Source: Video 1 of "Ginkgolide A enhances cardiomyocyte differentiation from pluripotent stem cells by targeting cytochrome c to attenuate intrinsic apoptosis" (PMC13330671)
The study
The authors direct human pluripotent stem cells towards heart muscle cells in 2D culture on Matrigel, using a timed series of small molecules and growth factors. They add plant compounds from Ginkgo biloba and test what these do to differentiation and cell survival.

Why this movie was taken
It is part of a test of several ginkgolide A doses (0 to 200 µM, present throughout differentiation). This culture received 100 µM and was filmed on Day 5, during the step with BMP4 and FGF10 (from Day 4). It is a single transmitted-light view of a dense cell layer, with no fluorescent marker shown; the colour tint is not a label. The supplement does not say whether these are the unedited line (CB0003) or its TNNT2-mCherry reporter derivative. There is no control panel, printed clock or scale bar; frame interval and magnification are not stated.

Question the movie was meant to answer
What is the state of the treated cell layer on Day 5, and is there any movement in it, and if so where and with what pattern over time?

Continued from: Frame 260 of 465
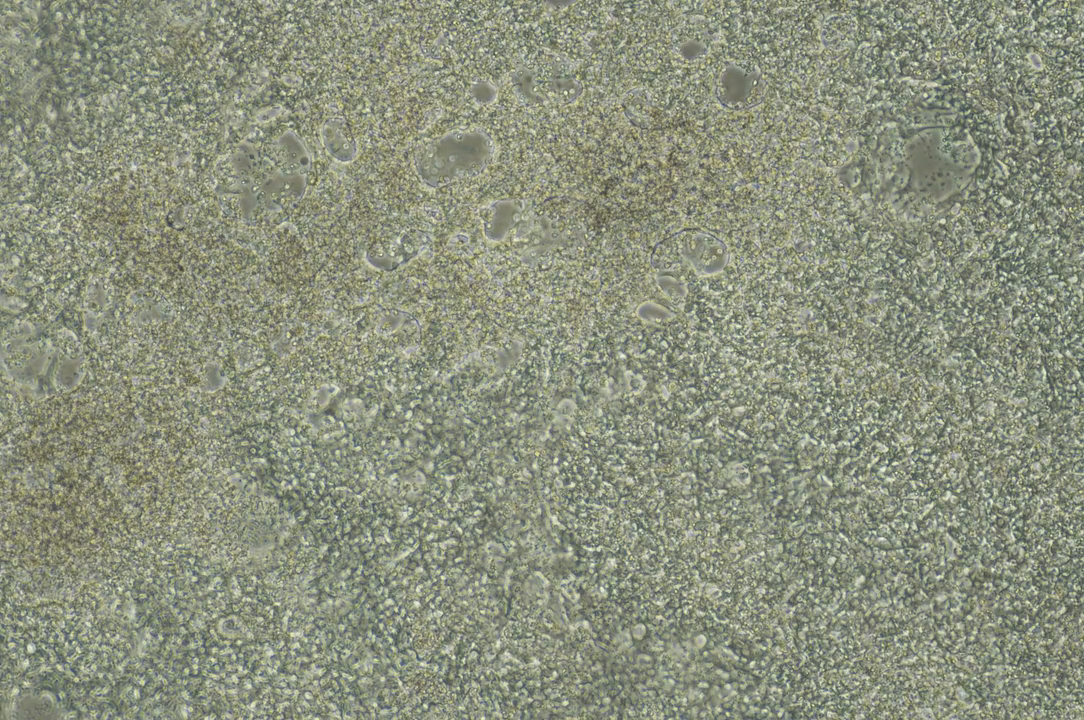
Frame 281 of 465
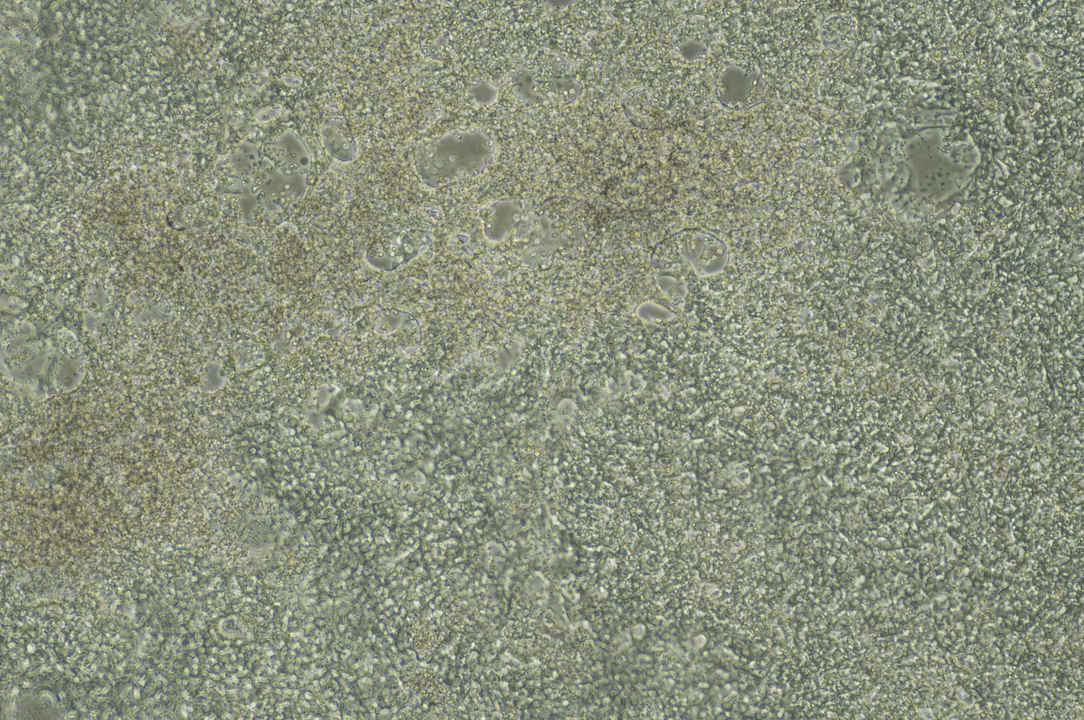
The cell layer spreads back from its ninth contraction by about frame 269, rests near frame 275 and is just beginning to shorten again at frame 281. Relaxation in each patch returns the cells to their starting places, which shows that the neighbouring tissue and its attachments act as the spring against which the contractile cells pull.

The large landmarks, the subdivided space, the oval one beside it and the fan-shaped group on the flank, keep their outlines throughout. The cleft in the rounded cluster at the coarser border turns slightly paler abruptly at about frames 279 to 281, without the cluster moving and out of keeping with the gradual pull of a beat. That abruptness fits a change in image coding better than cell activity, so it gives no evidence of a pacemaker there.

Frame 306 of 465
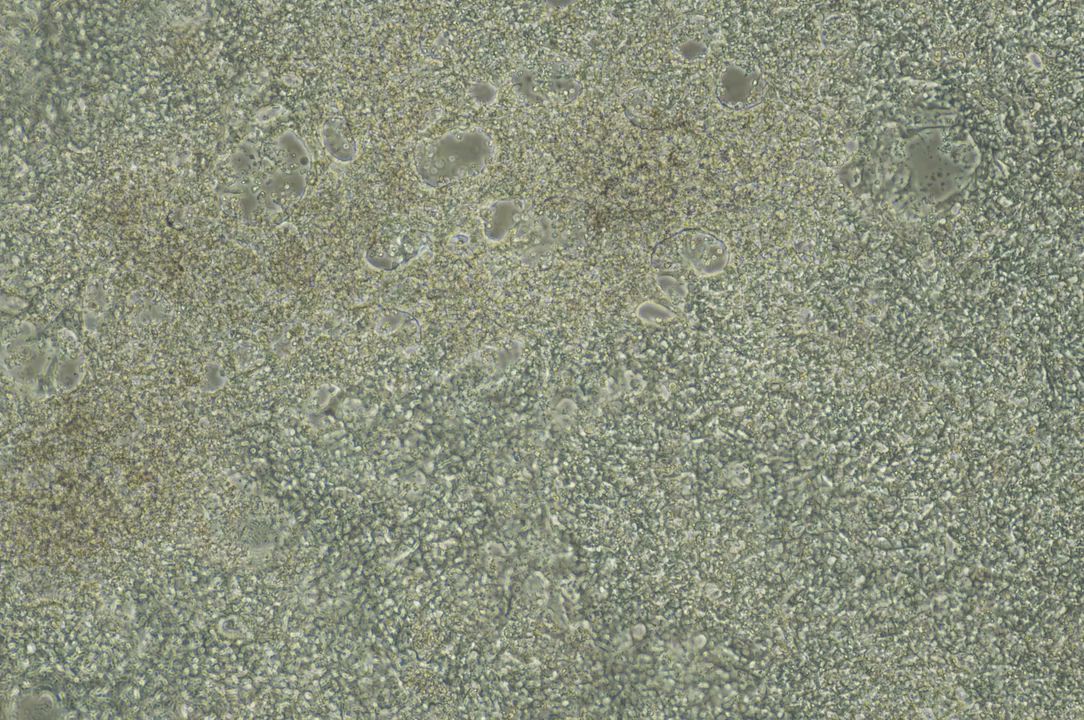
The cell layer makes a full tenth beat, shortening from about frame 282, fully contracted near frame 289, halfway relaxed at about frame 299 and at rest by frame 306. The same scattered patches take part and the spacing remains close to 30 frames, so the beat is sustained rather than a short burst.

The whole image refreshes abruptly near frame 300, yet the beat continues on time across it, so the rhythm does not come from how the video was stored. On the flank where compact cells give way to coarser ones, the subdivided space and the rounded cluster keep their distance. The cleft in that cluster is slightly darker again, a slow variation unrelated to the beat. Over the coarse cells, the small round bodies continue to creep in one direction while the layer under them only oscillates.

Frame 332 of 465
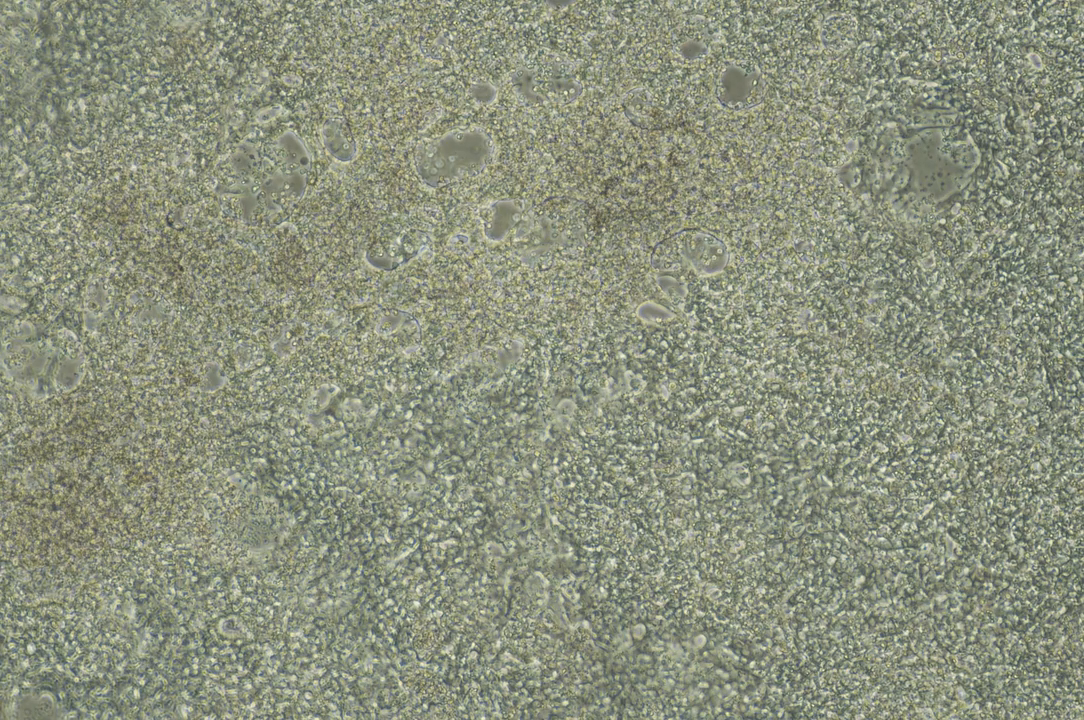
The cell layer beats an eleventh time, shortening from about frame 312, peaking near frame 318 and having largely relaxed by frame 332. The contracting patches are again centres towards which surrounding cells are drawn from several sides, with the clearest ones in the coarser cells.

The delay from the leading flank to the deepest coarse patch is still about six frames, a fifth of the cycle. A fixed order and delay over many beats is what conduction from one leading region would give; independent patches with similar rates would be expected to slip against each other. Conduction appears slow or indirect, but without the frame rate and magnification no speed can be given. Among the compact cells, the lobed and subdivided spaces keep their outlines, as the pulls near them remain a small fraction of a cell's width.

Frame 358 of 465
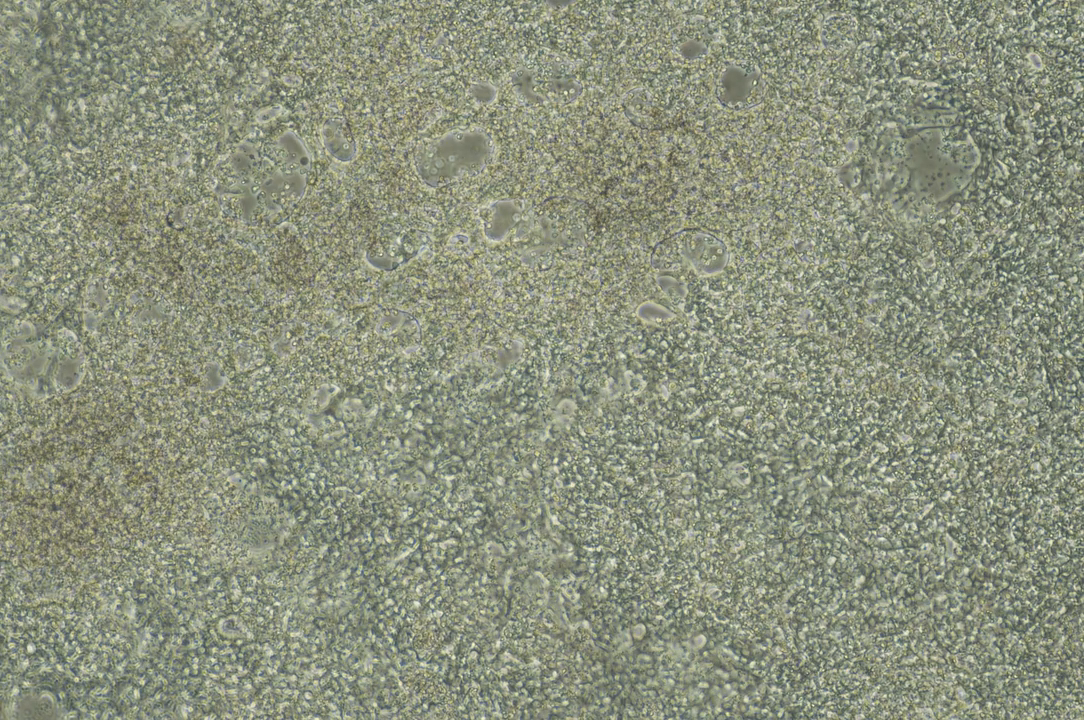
The cell layer rests near frame 336 and makes its twelfth contraction, shortening from about frame 342, fully drawn in near frame 349 and halfway relaxed by frame 358. The beat is no weaker than at the start of the movie, so there is no sign of the cells fatiguing or of the signal failing to reach distant patches.

Most of the field still moves very little. The dense compact cells between the smooth spaces stay close to rest, and the subdivided space and fan-shaped group keep their partitions and separation. A mixed layer, with sparse contractile cells among many that are not yet contractile or belong to other fates, would explain both the regular beat and the stable landmarks. Which cells have made TNNT2, and whether ginkgolide A has changed their number, cannot be read here.

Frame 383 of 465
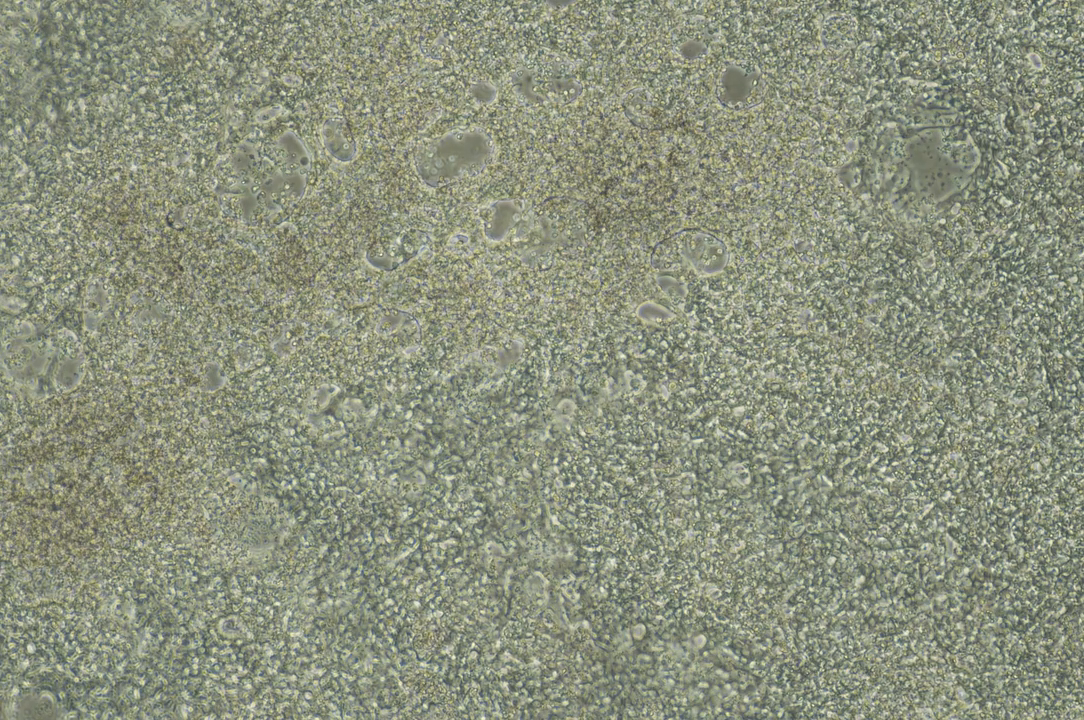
The cell layer rests near frame 365 and contracts a thirteenth time, from about frame 372, reaching full shortening near frame 379 and just starting to relax at frame 383. Where compact cells meet the coarser refractile ones, small centres pull inward on cue, while the cupped space, its small rimmed neighbour and the thin-rimmed space below keep their overall shape and separation.

Still neighbours therefore do not rule out contraction beside them. A weak patch held on all sides by attached cells moves its surroundings by a small fraction of a cell's width, and the displacement fades within a few cells. The rounded cluster at this border again varies slightly in shading, but not in time with the beat, so the contractile sites lie elsewhere, chiefly deeper in the coarse region and along its flank.

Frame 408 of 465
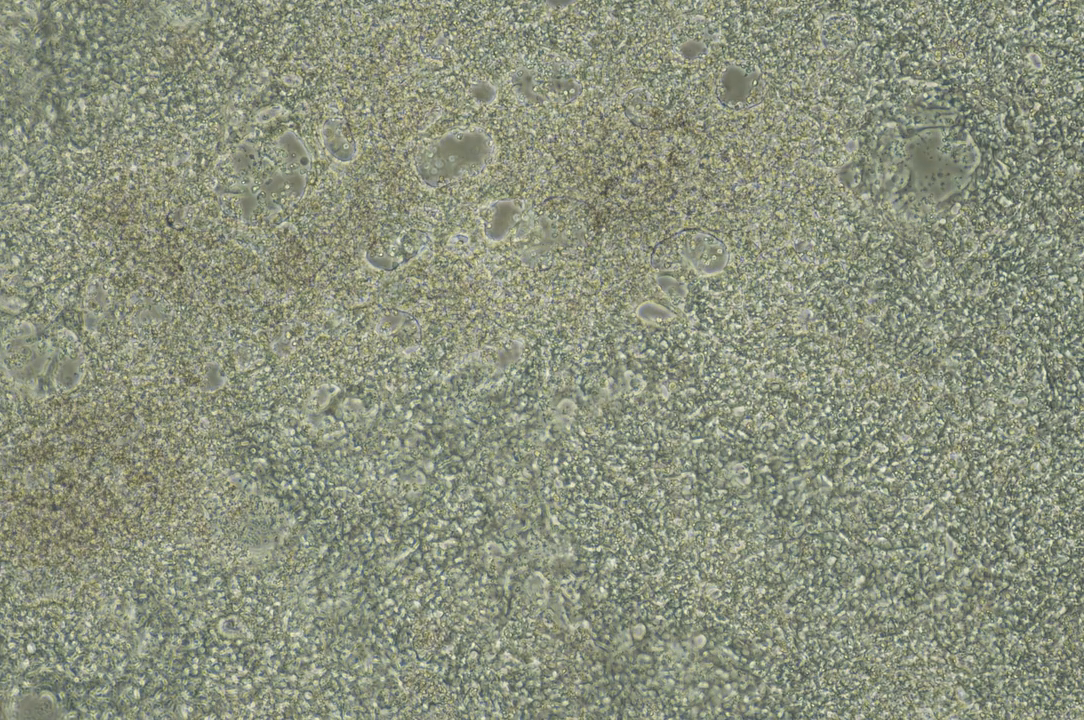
The cell layer relaxes by about frame 387, rests near frame 394 and contracts a fourteenth time from about frame 401, reaching full shortening at frame 408. Each beat has begun within a frame or two of the expected time, a regularity that fits spontaneous pacemaking by membrane currents and calcium cycling in early heart cells, although neither is imaged.

The landmarks along the compact-coarse boundary return to the same places after every beat, so there is no lasting rearrangement, crawling or detachment of the layer. The small ring-like body over the coarse cells, in contrast, has crept past several fixed cells without reversing. The two kinds of movement are distinct: a rapid, reversible contraction within the attached sheet, and a slow, one-way drift of probably loose bodies above it.

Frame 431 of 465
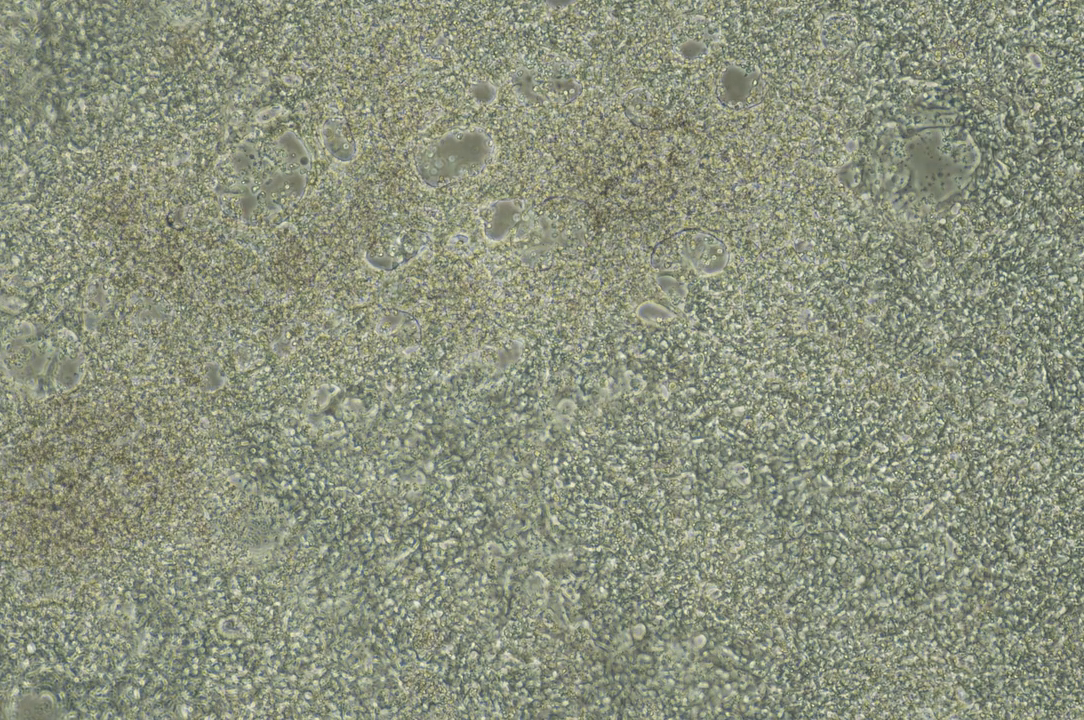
The cell layer spreads back from its fourteenth beat by about frame 417, rests near frame 425 and is beginning to shorten again at frame 431. This interval catches mainly relaxation and the resting phase, when the patches let go and the surrounding tissue draws them outward again.

The cleft in the rounded cluster at the coarser border still varies a little in shading, but it does not follow the beat and the cluster hardly moves. The cupped space and the thin-rimmed space below keep their outlines. The contractile activity remains where it was at the start, in scattered patches mostly among the coarser cells, and shows no sign over this clip of recruiting the quiet compact cells.

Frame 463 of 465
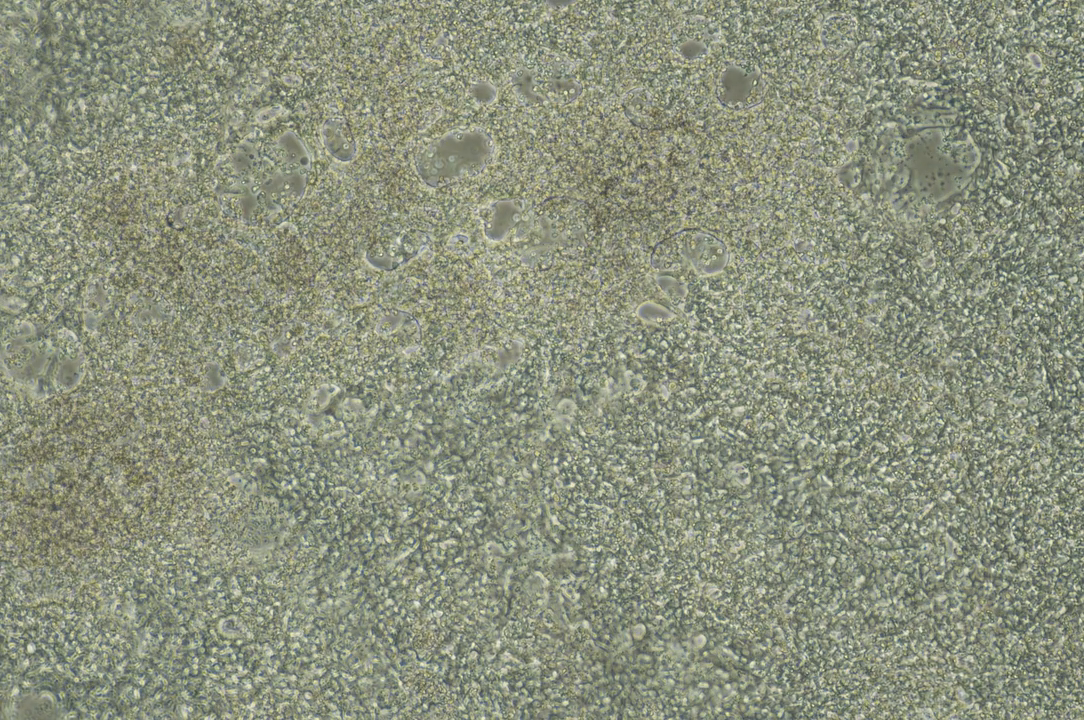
The cell layer completes its fifteenth beat, shortening from about frame 432, peaking near frame 438, relaxing by about frame 448 and resting near frame 454, and by frame 463 the next contraction is under way. Beats have come every 29 to 30 frames with almost no variation, always from the same patches and always led by the flank beside the broad speckled space.

The layer is therefore a confluent Day 5 culture with weak, regular, spontaneous contraction in scattered foci, which probably share one pacemaking source. Its smooth spaces keep their shape because each focus moves its neighbours by only a small part of a cell's width. Human cardiac monolayers made with other Wnt-based protocols have been reported to start beating around day 8 to 9 (PMC8987729), so this looks early, but protocols and cell lines differ. Crediting ginkgolide A would need an untreated culture filmed on the same day, and TNNT2 would show which cells are muscle.

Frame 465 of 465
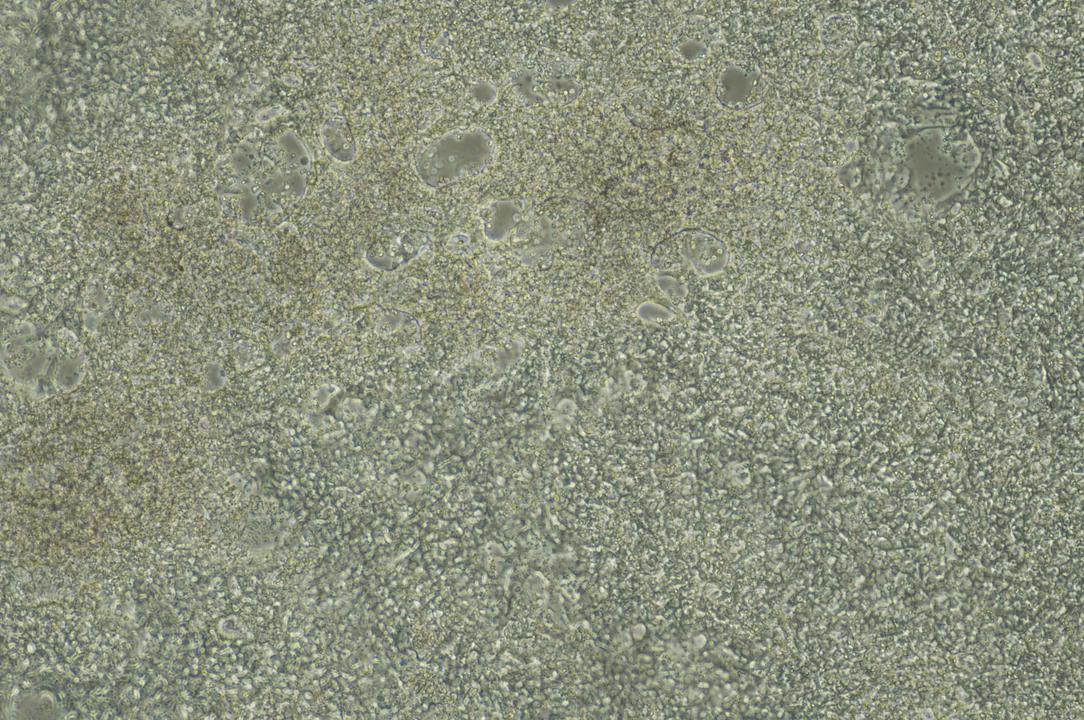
The cell layer is shortening into its sixteenth contraction as the movie ends, so these last frames catch the start of a beat rather than rest. Over so few consecutive frames the inward movement is far too small to see by eye, and the cupped space, its small rimmed neighbour, the lobed space and the rounded cluster hold their outlines.

The contraction starts on time, about 30 frames after the previous one, so the rhythm is intact at the end of the record. The movie closes on an attached layer whose scattered contractile patches are still beating together, with most cells around them moving little or only passively.

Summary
In directed cardiac differentiation, timed Wnt, BMP and FGF signals move pluripotent cells through mesoderm to cardiac progenitors, and beating follows once sarcomeres assemble and coupled cells share calcium transients. This Day 5 culture, in BMP4 and FGF10 with 100 µM ginkgolide A, is a confluent, attached sheet with a compact, finely granular region beside coarser refractile cells. Scattered small patches of it contract rhythmically throughout the movie: 15 complete contractions peak between about frames 22 and 438, and a sixteenth is starting at frame 465. Each cycle lasts about 29.6 frames, roughly half of it contracted, with almost no variation in timing or strength. Cells around each centre are drawn inward and then return, moving roughly a twentieth of a cell's width at most, so the smooth spaces and other landmarks keep their places and the layer looks still by eye. A few round bodies also drift slowly over the coarse cells, one of them by about three of its own diameters between frames 220 and 460; they are probably loose. Times in seconds are unknown.

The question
The layer is confluent, attached and spontaneously beating in scattered foci. The clearest centres lie among the coarser cells, along the flank beside the broad speckled space and at the border with the compact region; some compact cells take part, while a dense compact patch hardly moves. All foci keep one rate but not one instant. The flank leads, border centres follow about four frames later and the deepest coarse patch about six, in every complete beat. This fits conduction from one leading region, inside or beyond the field. At 30 frames per second, which is not stated, the rate would be about 60 per minute. The companion culture at 150 µM, also on Day 5, beats too, with a cycle of about 20 frames and larger displacements, but without frame rates, magnification or an untreated movie neither result shows a dose effect. Cell identity and survival cannot be read without markers.

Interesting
1. Separate foci keep a fixed order and delay although many cells between them hardly move. I am confident of the pattern, less so of its cause. In the early mouse heart, calcium transients cross tissue that does not yet contract (PMC5059139). Fast calcium imaging with a gap-junction blocker would show whether the quiet cells carry the signal, and blebbistatin would separate it from mechanical pull.

2. Contraction is clearer in coarser cells than in the densest compact patch. The quiet patch could be less mature, of another fate, or too packed to shift. My confidence in a fate difference is low. Staining for TNNT2, NKX2-5, SOX17 and OCT4 over a motion map of the same field would test this.

3. Regular beating on Day 5 is early beside monolayers that start around day 8 to 9 (PMC8987729). Ginkgolide A could speed differentiation, strengthen contraction or spare contractile cells, or the base protocol could simply be fast. Untreated and dose-matched cultures, filmed daily at a known frame rate and stained for TNNT2, would separate these.

